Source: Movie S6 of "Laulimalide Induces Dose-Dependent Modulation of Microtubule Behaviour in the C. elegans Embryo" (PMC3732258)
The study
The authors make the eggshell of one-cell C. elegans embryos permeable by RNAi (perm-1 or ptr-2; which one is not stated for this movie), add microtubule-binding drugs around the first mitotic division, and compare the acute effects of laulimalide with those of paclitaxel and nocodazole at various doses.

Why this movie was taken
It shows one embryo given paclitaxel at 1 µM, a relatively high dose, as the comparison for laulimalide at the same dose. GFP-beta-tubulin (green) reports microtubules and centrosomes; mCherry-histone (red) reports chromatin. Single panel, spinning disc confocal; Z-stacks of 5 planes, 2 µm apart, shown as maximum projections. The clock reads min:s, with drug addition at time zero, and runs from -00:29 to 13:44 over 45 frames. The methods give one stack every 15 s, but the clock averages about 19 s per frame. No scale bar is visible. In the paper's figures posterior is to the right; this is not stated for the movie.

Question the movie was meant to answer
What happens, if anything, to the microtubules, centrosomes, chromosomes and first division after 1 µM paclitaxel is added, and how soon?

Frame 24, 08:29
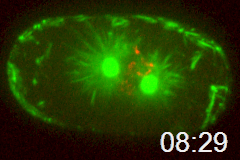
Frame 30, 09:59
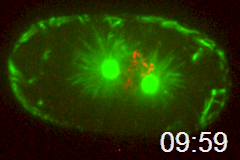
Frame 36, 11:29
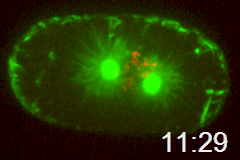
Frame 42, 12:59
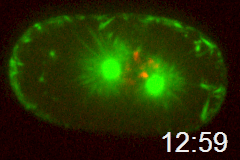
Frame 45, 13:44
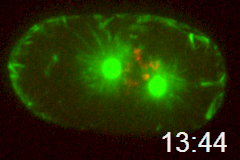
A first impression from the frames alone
Late centrosome widening is one-sided: only the centrosome facing the bundle frame moves. Seen: after about 09:59 the far centrosome stays almost fixed, while the near one creeps toward its own cell end by roughly 3% of embryo length (eye estimate). The tilt of the axis hardly changes. The notes treat this as general widening. Spindle elongation or mutual pushing should move both poles unless one is held. Inference: one-sided cortical pulling, for example a residual posterior-like bias, or anchoring of the far aster, would fit. The near end is not proven to be posterior, and net force could also come from aster shrinkage on one side.

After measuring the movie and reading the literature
One spindle pole creeps outward despite paclitaxel arrest
In the one worm embryo filmed at a high paclitaxel dose, one of the two centrosomes slowly moves about 3% of the embryo length toward its own end while the other does not move outward; drift of the whole embryo does not explain it, but the cause cannot be settled from one flattened movie.

What cannot be tested comes first: there is one embryo at this dose, no depth data, no polarity marker and no force perturbation. The movement is shown; its cause is not.

After about 10 minutes in 1 µM paclitaxel, in 1 of 1 embryo, the centrosome beside the bundle frame moves toward its own end and the other does not move outward. From frame 30 to 45 the right core goes from x=150.0 to 157.4 px and the left from 109.7 to 111.1. Fits give 1.84±0.12 and 0.58±0.10 px/min, both rightward. Pole distance grows 6.6 px, 3% of embryo length, after a flat period. Noise is 0.27 px and the result does not depend on threshold. It is not whole-embryo drift: the right cell end first moves inward and then stands still, and the left end is nearly fixed.

Mutual pushing or ordinary elongation fits poorly unless the left pole is held. A weak net pull on the right aster is the simplest reading (inference, about 35%). A bundle near the right end shifts toward the aster before the fast phase, but a link between them is not shown. Several measurements count against a firm claim. The fastest pole movement coincides with the right end stopping its retraction and with a 6 px upward shift of bundles there, so a partial roll or local flow is possible. Six of eight of those bundles move left, opposite to the pole, which argues against simple carriage. Free aggregates on the left move earlier than the pole and so do not support a common pull.

The suggested posterior bias is weakened. In the pre-drug frames the polar body, normally anterior, lies by the right end. Figure 3 seems to show this embryo, but its pre-drug panel is turned by 180 degrees relative to the movie while its later panels are not, so its orientation label is unsafe.

One-sided widening is not special to paclitaxel: in 1 of 5 other movies (50 nM laulimalide) only the posterior pole moves outward, while in the control both do. The paper plots late widening at 100 nM in Fig 2B and says that no pole separation occurred at 1 µM. All figures and Fig S1 were viewed; none tracks single poles. What remains new is small: at 1 µM this embryo does widen late, and one pole does it. Z-stacks, a PAR marker, and gpr-1/2 RNAi or cutting the bundles would decide.

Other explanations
1. Change of tilt or partial roll in depth, about 25%. For: maximum projection; right-end landmarks shift up by a median 6 px in frames 38-45 while the right core shifts down (Ry +1.39 px/min); core area jumps 247 to 280 px from frame 44 to 45. Against: a roll about the long axis does not change x, and a swing about the left pole would need about 25 px (about 5 µm if the embryo is 50 µm long) of earlier depth offset. 
2. Local cytoplasmic flow or shape change at the right end, about 20%. For: timing (above); one low bundle moves right 4-6 px in frames 38-45. Against: 6 of 8 landmarks there move left; inner cytoplasm itself has no tracked marks, so a counter-flow is not excluded. 
3. Delayed, weak anaphase-like elongation with polarity bias, about 15%. For: S5 shows one-sided outward movement of the posterior pole; Fig 2B shows late widening in 100 nM paclitaxel. Against: polar body by the moving pole; control elongation moves both poles; no chromatid separation seen. 
4. Whole-embryo drift, duplicate frames, centroid or core-growth bias, about 5%. Against: left edge moves 0.30 and left core 0.58 px/min versus 1.84 for the right core; the right edge moves the other way; threshold-independent.

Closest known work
Nearest: PMC3732258 (opened, source). Same: late widening of centrosome distance under paclitaxel, plotted at 100 nM (Fig 2B). Differs: distance only, lower dose, no split into the two poles; claims no pole separation at 1 µM. Left as new: in 1 of 1 embryo at 1 µM there is a late 3% widening, made by one pole. 
PMC2924899 (passages opened): astral pulling on the cortex, stronger at the posterior, with dynamic microtubules and no paclitaxel. 
PMC10627822 (passages opened): cortical and cytoplasmic dynein pulling spaces centrosomes; no paclitaxel. 
PMC3173474 (passages opened): acute drugs in permeable embryos; mistitrated perm-1(RNAi) gives second polar body resorption, a possible source of the third nucleus here. 
PMC1635065 (passages opened): polar-body end is anterior; an unextruded polar body can join the pronuclei; eggshell loss can disturb polarity. 
PMC5053539, PMC2686839, PMC5071606: abstracts in search only, not opened. 
The searches made returned no paper tracking single poles under paclitaxel in this embryo; that is not proof of absence.

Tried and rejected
Whole-embryo drift, core saturation or growth bias, repeated frames: rejected. 
Own idea that the aster draws in free aggregates on the left while hauling itself right: dropped, because those aggregates move before the pole does and other left landmarks move left. 
Own idea that the control shows mainly posterior pole movement: narrowed, as both poles move outward in its late elongation. 
Simple co-flow with right-end bundles: not supported (6 of 8 move left), but counter-flow or roll remains open. 
Outline matching for embryo orientation and half-embryo registration: uninformative. 
Link between aster and bar: ambiguous. 
Tracks in S1 and S5 jitter by a few px; the S2 left edge was not measurable in a check (its value is the search limit).

